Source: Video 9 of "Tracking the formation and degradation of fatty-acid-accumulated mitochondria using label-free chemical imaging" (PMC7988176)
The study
The authors use label-free chemical microscopy to image lipids and mitochondria in living MIAPaCa-2 human cancer cells, in cells cooled to room temperature (24 °C) and then rewarmed to 37 °C.

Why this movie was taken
The file has no caption of its own. From the file order it is probably one of the later segments of the time-lapse series the supplement calls Video S3, in which a cell is filmed at 24 °C and then during rewarming to 37 °C. Which segment, and so the temperature, is not certain. It is a single greyscale panel, a 150 x 150 pixel crop, with no dye. Brightness is the coherent anti-Stokes Raman scattering (CARS) signal from C–H vibrations, tuned to lipid CH2; lipid-rich structures appear brighter. The movie has 100 frames; the paper's typical interval is 2.2 s per image, so about 220 s if that holds here. No clock or scale bar is visible in the frames supplied.

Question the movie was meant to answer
Do lipid-rich structures in the cell change in shape, position or brightness over time under these temperature conditions?

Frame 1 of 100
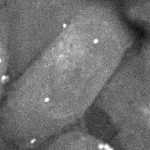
A pancreatic cancer cell lies obliquely between its neighbours, handling fatty acids in two main ways: it stores them as neutral lipid in droplets, or passes them to mitochondria to be burned by β-oxidation. Cooling slows enzymes, motors and membrane traffic, so supply and oxidation can fall out of step; the study asks whether fatty acids then build up in mitochondria and clear on rewarming. In an earlier file of this same cell, rods of the kind the authors call fatty-acid-accumulated mitochondria shorten into compact bodies. The caption puts rewarming at about 380 s, so this later file was probably taken after rewarming began, though nothing in it states the temperature.

The cell now holds its concentrated lipid only as compact bodies. Two strongly CH2-rich ones sit well apart inside it, and another lies at its border with a neighbour. They may be lipid droplets or rounded, fatty-acid-filled mitochondria, since densely packed acyl chains in either would give such a signal; I call them droplets for short. No rod-shaped, fatty-acid-filled mitochondrion can be recognised. Adjacent cells carry similar bodies, some clustered near the cell edge, so lipid load varies between cells. A mottled, moderately bright patch of cytoplasm probably reflects crowded organelle membranes, perhaps ER and mitochondria. The smoother, slightly dimmer interior may include the nucleus, though its boundary is unclear. The cell's edges are smooth and intact, with no blebbing.

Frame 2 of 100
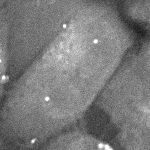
Over this single interval, about 2 s if the usual rate holds, the cell keeps its lipid stores essentially where they were. Its two probable droplets and the one at the border each shift by less than one original pixel, no more than frame-to-frame jitter, and they neither grow, fuse nor fade. That is expected: making or breaking down triglyceride usually takes minutes to hours, so a droplet's lipid content should barely change in seconds. Motor-driven organelles can cover a micrometre or so in this time at 37 °C, but they also pause often, so still droplets do not tell us the temperature.

The mottled cytoplasm keeps its place while its fine grain differs, which could be small organelles jostling or drifting through the focal plane, though noise is similar in size. The whole field brightens, including the gap without cells, so the brighter neighbour is not evidence of lipid gain.

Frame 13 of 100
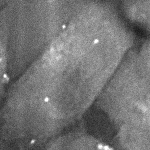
Over about 24 s, if the usual interval holds, the cell keeps its lipid stores in place. Its two probable droplets and the one at its border wander by about one original pixel or less, without lasting growth, fusion or loss. Their small displacements differ in direction, so this is not simply the whole cell drifting. Confinement by the cytoskeleton and crowded organelles, or tethering to ER, could explain it; no directed transport is seen. The paired bodies in the neighbour shift and reorient slightly but remain together.

A smoother, rounded region beside the lower droplet is now easier to make out, bordered toward the cell's end by a brighter crescent. This is probably one end of the nucleus, poor in lipid, with membrane-rich cytoplasm around it. Its abrupt darkening and the patch's apparent shift toward the cell edge come only in the last image, with uneven vertical brightness bands, so neither shows lipid loss or organelle migration. No rod-shaped, fatty-acid-filled mitochondrion has appeared.

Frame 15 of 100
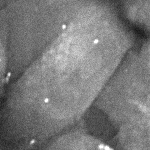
The neighbour's paired lipid-rich bodies make the clearest movement so far. Within one interval, about 2 s if the usual rate holds, the brighter body lies roughly four original pixels nearer the central cell and its dimmer partner trails on the opposite side; the new arrangement persists into the next image. Two attached droplets, or one droplet tethered to another organelle, probably swivelled as a unit, driven by motors, cytoplasmic stirring or thermal motion. The partners may also have exchanged brightness by moving through focus, so rotation is not proven. It is too brief to reveal temperature.

The central cell holds its own droplets within about one original pixel, so this was local motion. Its probable nucleus regains brightness within seconds, as does the cell-free gap beside it, supporting the earlier view that lipid was never lost. Another neighbour's elongated, CH2-rich streak looks longer, perhaps a membrane or organelle tilting into focus, but its identity is unclear.

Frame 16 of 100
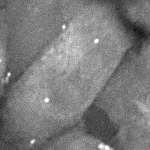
The central cell keeps its stored lipid where it was: both probable droplets and the one at its border move by less than one original pixel over this interval, with no growth, fusion or loss. The end of the cell around the lower droplet brightens broadly and smoothly in about 2 s, if the usual rate holds. New acyl chains could not plausibly be made or delivered across that much cytoplasm so quickly, and signal has been uneven before, so this is probably varying CARS excitation or focus rather than lipid gain.

The neighbour's lipid-rich pair keeps its new orientation, so the swivel was not a one-frame flicker. The dimmer partner now looks less like a second round droplet and more like a short, bent strand trailing from the brighter body. This may be a droplet touching an ER tubule or mitochondrion, a common contact in other cells, but a smaller droplet blurred by motion would look similar.

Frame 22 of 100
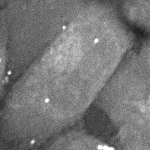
The neighbour's lipid-rich pair is probably loosening its contact. Its brighter body stays close to the dimmer strand for most of this interval, about 13 s if the usual rate holds. In the last few images it moves almost two original pixels farther away, and a dark gap finally separates them. The strand itself resolves briefly into bead-like spots, which favours a short row of small droplets over the continuous ER tubule or mitochondrion I suggested earlier. A weak tether pulled apart by motors or cytoplasmic jostling would fit, but so would a linking piece slipping out of focus.

In the cell below, the clustered droplets now show a third body alongside the first two. It more likely entered the focal plane or the imaged area than formed anew in seconds.

The central cell holds its droplets within about one original pixel. Its lower end has dimmed again, supporting the view that the earlier brightening was not lipid gain.

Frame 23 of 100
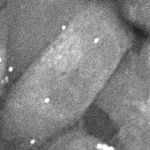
The neighbour's brighter lipid-rich body, probably a droplet, has now broken away from its dimmer partner. In one interval, about 2 s if the usual rate holds, it travels roughly four original pixels, while the bead-like strand stays within about half a pixel. The gap between them widens clearly, so a linking piece merely slipping out of focus no longer explains the separation. The droplet continues away from the strand, as in the preceding images, but faster. A motor pulling it along a microtubule after a weak contact gave way would fit, as would elastic recoil or a chance jump in loose cytoplasm; one step cannot decide between them, or reveal the temperature. The droplet stays compact and bright, so its lipid is being relocated rather than consumed.

The central cell's droplets stay in place. Its lower end brightens again without matching droplet growth, another reversible swing that is probably optical rather than lipid gain.

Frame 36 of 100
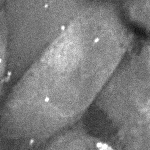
The neighbour's wandering droplet reverses course and returns to its partner, so my "broken away" described only a temporary separation. It first takes another outward step of three to four original pixels, hovers for about 13 s if the usual rate holds, then swings about four pixels back within one interval and closes the rest of the gap more slowly. Opposing motors acting on one microtubule could do this, as could an unseen elastic tether; random motion is less likely but possible. The partner now looks like a continuous bent strand, reopening the ER tubule or mitochondrion explanation over a row of droplets. The droplet's dimming on contact could be defocus, so it does not show lipid transfer.

Farther along apparently the same cell, a faint body makes the longest run so far: about thirteen original pixels in three intervals, roughly 7 s, then it pauses. It brightens on the way, too fast for new lipid synthesis, so it probably rose into focus while a motor or local flow carried it.

The central cell's lower droplet strays about two original pixels and returns, consistent with confinement. At its far corner a small, round, lipid-poor spot appears and stays, probably a fluid-filled vacuole. In other work these cells drink fluid avidly by macropinocytosis (PMC5295440), but no uptake is seen here.

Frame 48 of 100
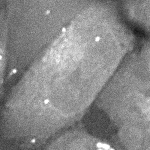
The neighbour's droplet and its strand now travel together, which strengthens the case for a physical link. Over about 26 s, if the usual rate holds, the droplet mostly hovers and swivels, then makes two quick steps toward the central cell. The strand's attached end stays nearly fixed during the first step but follows in the second, as if pulled once slack was used up. A motor hauling a tethered droplet would explain this stop-and-go movement, but so would passive stirring. The strand could still be a tubular organelle or small droplets.

The other body in apparently the same cell moves differently: it shifts about seven original pixels toward the pair's end, dimming partway and then recovering, as expected for a passage slightly out of focus. Directed transport or slow cytoplasmic flow could carry it.

In the central cell, the two droplets shift up to about two original pixels in different directions, staying compact, while the border droplet creeps between two and three along the cell edge. The lipid-poor spot at the far corner stays sharp and in place, favouring a real vacuole. The mottled cytoplasm looks grainier, but this fluctuates and does not establish mitochondrial lipid accumulation.

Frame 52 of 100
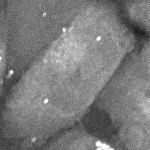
The neighbour's droplet and its strand back away from the central cell as a unit, undoing part of their recent advance. Over about 9 s, if the usual rate holds, the droplet barely moves, makes two steps totalling roughly three original pixels, then edges back; the strand keeps contact and swings around it. This supports a physical link, and the reversal fits opposing motors or elastic recoil better than one steady pull, although passive stirring remains possible. The other body in apparently the same cell wavers, then jumps nearly four original pixels toward the pair, so its earlier glide was not smooth, continuous flow.

The central cell holds its two droplets within about one original pixel. Small spots in its mottled cytoplasm stand out for several images, then weaken; they may be tiny droplets or mitochondria crossing focus, so lipid accumulation is not shown. A lipid-rich body at its lower border dims in one interval and stays dim, probably from defocus, since lipid consumption would be slower.

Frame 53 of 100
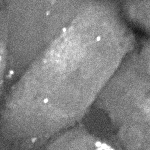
The neighbour's solitary lipid-rich body, probably a droplet, reverses direction. In one interval, about 2 s if the usual rate holds, it moves nearly four original pixels away from the droplet-strand pair, undoing most of its last jump. Such back-and-forth movement argues further against steady flow. Opposing motors, elastic recoil or confined random motion would fit, and none reveals the temperature. The pair barely moves, so the two are not being carried together. A fainter body appears farther along that cell, more likely entering focus or the imaged area than newly formed.

The central cell keeps its two droplets and the border one within about half a pixel. Several small spots in its mottled cytoplasm stand out again at nearly the same places, which suggests real, anchored structures rather than noise, perhaps tiny droplets or lipid-rich mitochondria. The surrounding patch brightens broadly toward the cell edge too, probably from changing focus or excitation, so this is not evidence of mitochondrial lipid gain.

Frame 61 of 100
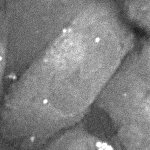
The neighbour's lipid-rich pair swivels about its strand. Over about 18 s, if the usual rate holds, the pair mostly jostles; then, late on, the droplet swings roughly four original pixels around the strand, which hardly moves. An anchored strand holding a droplet by a flexible contact would fit, with motors or stirring supplying the push. The droplet dims to nearly the strand's brightness in the last images, probably by tilting out of focus rather than losing lipid. The solitary body jumps back toward the pair, hovers, then fades, probably leaving focus; the faint spot seen last may not be the same body.

In the cell across the gap, a faint body runs about eight original pixels toward the central cell in roughly 13 s, then stops. A run followed by a pause fits motor transport without proving it.

In the central cell, both main droplets stay within about two original pixels. Beside the border droplet, a small body gradually stands out and persists, while the border droplet itself also brightens. The shared rise fits both moving into better focus; local lipid accumulation is less likely but not excluded. A small lipid-poor spot now sits beside the lower droplet, perhaps another vacuole. A fine curved rim beside that droplet strengthens the nuclear interpretation, probably marking perinuclear membranes.

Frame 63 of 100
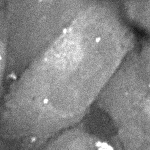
The central cell's mottled cytoplasm probably has small lipid-rich structures moving through focus. Over about 4 s, if the usual rate holds, one compact spot stands out there, then gives way to a short, broader bright structure within about two original pixels. A small droplet shifting among its neighbours would fit, as would a tubular mitochondrion tilting into the plane, but its shape is too short-lived to identify it. Near the cell edge, a small body also blurs and then sharpens. The patch and much of the cell brighten together, again favouring focus or excitation over lipid accumulation.

The two main droplets hold position within about one original pixel; the upper one looks more elongated, perhaps from motion or an unresolved companion. The neighbour's droplet-strand pair stays joined while its strand shifts slightly, consistent with a flexible contact. Bodies newly visible at the outer limits of two neighbours probably moved into view.

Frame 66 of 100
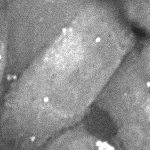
The neighbour's droplet and its partner stretch apart while staying close. Over about 7 s, if the usual rate holds, the partner changes from a bent strand to a compact, rounded body, moving out mainly in the last interval to roughly six original pixels from the droplet. A faint bridge may remain, so two small droplets joined by a thin tether, perhaps an ER tubule, now look likelier than one long mitochondrion. A strand tilting through focus could look similar.

That cell's solitary body steps about four original pixels toward the pair, fades, then reappears near the same place, as expected for focus loss rather than lipid consumption. In another neighbour, a bright body moves inward from the image edge, supporting arrival over formation.

The central cell keeps its stores in place, and its upper droplet looks rounder again, giving no support for a companion. The lipid-poor spot near its far corner is still there, beside a curved rim. The spot is probably the vacuole seen earlier and the rim the far end of the nuclear envelope.

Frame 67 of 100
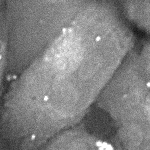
The neighbour's two lipid-rich bodies pause in their stretched arrangement: over about 2 s, if the usual rate holds, each moves by about one original pixel or less. The outer body dims and the bridge between them is less distinct, probably through slight defocus, so neither a broken tether nor lipid loss is shown.

The central cell's two droplets and the body at its lower border shift about one to two original pixels in much the same direction, while its border droplet and the cluster in the cell below hardly move. Local cytoplasmic displacement could do this, but a single small step is not evidence of transport.

The small lipid-poor spot beside the lower droplet stands out in a place it has held for about 30 s, so it is more likely a small vacuole than chance grain. A faint ring in the mottled cytoplasm could be membranes around a vesicle or chance grain. Neither is a fatty-acid-filled mitochondrion, which would be rich in CH2. The rim near the far corner is less distinct in this dimmer image, which alone does not show that the structure has gone.

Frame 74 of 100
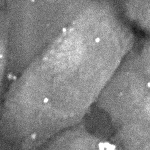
The neighbour's two lipid-rich bodies relax toward each other after being stretched. Over about 15 s, if the usual rate holds, their spacing falls from roughly six original pixels to five, the pair tilts slightly, and the outer body regains brightness. Its earlier dimming was therefore probably defocus, and the continued association fits a flexible tether, though a shared pocket of cytoplasm could also hold them together.

In the central cell, the lower droplet takes a step of two to three original pixels toward the cell's end, then stays there while the upper one moves by about one; this looks like local repositioning within a confined space. The lipid-poor spot beside the lower droplet fades gradually after lasting about 40 s, as a small vacuole leaving focus or shrinking would. The one at the far corner narrows to a slit alongside the nuclear rim but remains. The ring in the mottled cytoplasm is lost, so it was probably not a stable vesicle.

Across the cell-free gap, the faint body in another neighbour moves four to five original pixels toward the central cell over several seconds, then rests, consistent with another brief motor-driven run or a release from confinement. The cluster below shifts and rearranges at the end without clear fusion.

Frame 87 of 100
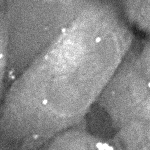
The neighbour's two lipid-rich bodies turn about each other while remaining associated, strengthening the case for a flexible tether. Over about 29 s, if the usual rate holds, the pair swivels roughly a quarter-turn in the first third, stretches from five to about eight original pixels, then shortens to about five and tilts partly back. A faint bridge and a brief streak beyond one body suggest a thin tubule or smaller droplets, pulled by motors or stirring.

In the cell across the gap, the faint body rests, then moves about six original pixels toward the central cell in roughly 7 s. This is its third run in that direction, each followed by a pause, which favours motor transport without proving it.

The central cell's main droplets shift by two original pixels or less. The curved rim near its far corner and the one beside the lower droplet now outline one large nucleus, with two rounded, slightly brighter bodies inside that are probably nucleoli, and mottled organelles alongside. Both main droplets lie at the margin of this outline. The lipid-poor slit lies just outside the far rim, so rim and vacuole are probably separate structures. The border droplet's small companion fades, probably from defocus.

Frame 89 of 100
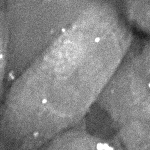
The neighbour's two lipid-rich bodies draw together again. Over about 4 s, if the usual rate holds, their spacing falls from roughly five original pixels to three or four, and they end as an almost continuous short rod. Recoil of a flexible tether would fit, but the rod may just be two small droplets too close to resolve, so it does not show fusion. Farther along apparently the same cell, a faint body steps four to five original pixels toward the central cell's edge, then changes direction along that edge. The turn fits a motor switching tracks or confined motion better than one steady pull.

In the central cell, the main droplets move about one original pixel, while the body at its lower border creeps inward by nearly three. The mottled cytoplasm dims within seconds and looks coarser, with short curved threads. These may be tubular mitochondria or ER coming into focus, but are too indistinct to show fatty-acid accumulation or loss. The far-corner rim weakens without disappearing.

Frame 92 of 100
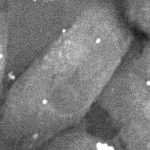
The central cell's mottled cytoplasm probably holds small anchored structures: several compact spots keep their places over about 7 s, if the usual rate holds, even as the whole patch dims in the last image. The neighbouring cytoplasm darkens too, so excitation or focus explains this better than fatty-acid oxidation. The short curved threads I noted do not persist, which weakens the mitochondria or ER reading.

The main droplets move about one original pixel or less. The body at the lower border creeps back by roughly two, undoing most of its inward movement, as a confined or elastically held droplet would. The rim and darker interior beside the lower droplet stand out better, supporting a lipid-poor nucleus there.

The neighbour's pair stays joined but ends more bent than rod-like, giving no evidence of fusion. Its faint body near the border disappears in the last image, probably by leaving focus. Across the gap, a bright droplet edges about two original pixels farther into view.

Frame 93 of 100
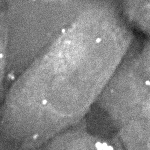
The central cell's mottled cytoplasm regains its CH2 signal within one interval, about 2 s if the usual rate holds, reversing the dimming just before. Compact spots near the cell edge brighten at nearly the same places, so anchored small droplets or lipid-rich organelles probably remained there throughout. Mitochondria are unlikely to fill with fatty acid this fast, and cytoplasm on both sides of the cell and the cell-free gap brighten as well, so a change in excitation or focus is likelier.

The main droplets and the border one move by less than one original pixel, showing no release or uptake of stored lipid. The curved rim beside the lower droplet persists, but the interior it encloses contrasts less with the surrounding cytoplasm, so the nuclear reading rests mainly on the rim here. The neighbour's pair stays joined with little movement. Across the gap, the bright droplet edges inward by about one more pixel and looks elongated, perhaps revealing an attached companion.

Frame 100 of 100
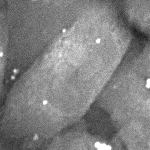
The neighbour's two lipid-rich bodies end the movie by stretching apart again. Over about 15 s, if the usual rate holds, they stay joined and turn gradually. In the last interval the body farther from the central cell's edge then steps three to four original pixels and brightens while its partner barely moves, leaving a gap of about six to seven. They therefore had not fused; a motor pulling on a slack tether or free jostling would fit.

Across the gap, the bright droplet now clearly has a companion, and the two swivel together. The fainter body there turns and creeps about five original pixels along the central cell's border, more evenly than in its earlier runs, so slow transport or cytoplasmic drift is possible.

The central cell keeps its main droplets within about one original pixel. Its mottled patch is dimmer with one persistent spot, and its nuclear rim fades, probably from excitation or focus. Overall, the movie shows compact lipid bodies being repositioned. It shows no rod-shaped, fatty-acid-filled mitochondrion forming or rounding up, and cannot show whether the compact bodies are mitochondria that had rounded earlier.

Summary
Cells pack spare fatty acids into lipid droplets and can pass them to mitochondria for oxidation, while motors, organelle contacts and cytoplasmic stirring reposition lipid-rich bodies. Here the central cell kept its two main bodies compact for about 220 s, if the usual interval holds; they ended only two to three original pixels from where they began. The border body crept about five pixels along the cell edge, most of them by frame 53 (about 115 s). A neighbour's lipid-rich pair was livelier: it swivelled near 30 s, separated near 48 s, rejoined by about 77 s, then stretched and relaxed repeatedly from about 140 s. The pair ended roughly ten pixels nearer the central cell, so a flexible tether is likely but unproven. Other bodies moved in runs and pauses, one covering about thirteen pixels in 7 s (frames 29–32), another approaching in three runs (frames 54–84). Both main bodies lie at the margin of a large nucleus with two probable nucleoli, and small lipid-poor spots, probably vacuoles, last 40 s or more.

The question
The movie answers this partly. Position clearly changes. Shape changes mainly by regrouping of small bodies; neither fusion nor growth is established. Brightness fluctuates, but quick reversals (frames 16, 22–23 and 92–93) involve most of the field and favour optical causes. The border body brightens by about a third and returns over two minutes, together with a small companion, which fits focus. The brightest bodies saturate the image, so modest lipid gain or loss inside them would be missed. The comparison comes from other files: this cell held lipid-rich rods in Video 4, and in Video 5 rods gave way to compact bodies. Video 8 has the same frames as this movie, so in file order it follows that change, and rewarming had probably begun. Mitochondrial fatty-acid accumulation or degradation is therefore not seen happening here, and temperature cannot be read from the movement.

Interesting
First, the compact bodies may be rounded fatty-acid-filled mitochondria rather than ordinary droplets. In Video 5 a rod about fourteen pixels long became a compact, brighter body within a frame or two; elsewhere, mitochondria that lose membrane potential shorten into spheroids without fission (PMC5762872). Confidence is moderate, because one file between Videos 5 and 7 was not examined. Membrane-potential, mitochondrial and droplet-coat markers during rewarming would decide.

Second, the neighbour's pair separates, rejoins and turns without lasting fusion. An ER or mitochondrial tether is possible; I am moderately confident of the association, but not of the tether. Fast volumetric CARS with organelle markers, plus nocodazole to remove microtubules, would test it.

Third, both main bodies sit at the nuclear margin while the border body creeps along the cell edge. Perinuclear tethering and cortical flow could explain the contrast. In other human cells, droplets at the nuclear envelope project toward the cytoplasm (PMC12084420), so an intranuclear position is unlikely, but one plane cannot exclude it. Lamin and membrane labels, z-stacks and actin or myosin inhibition would separate these.

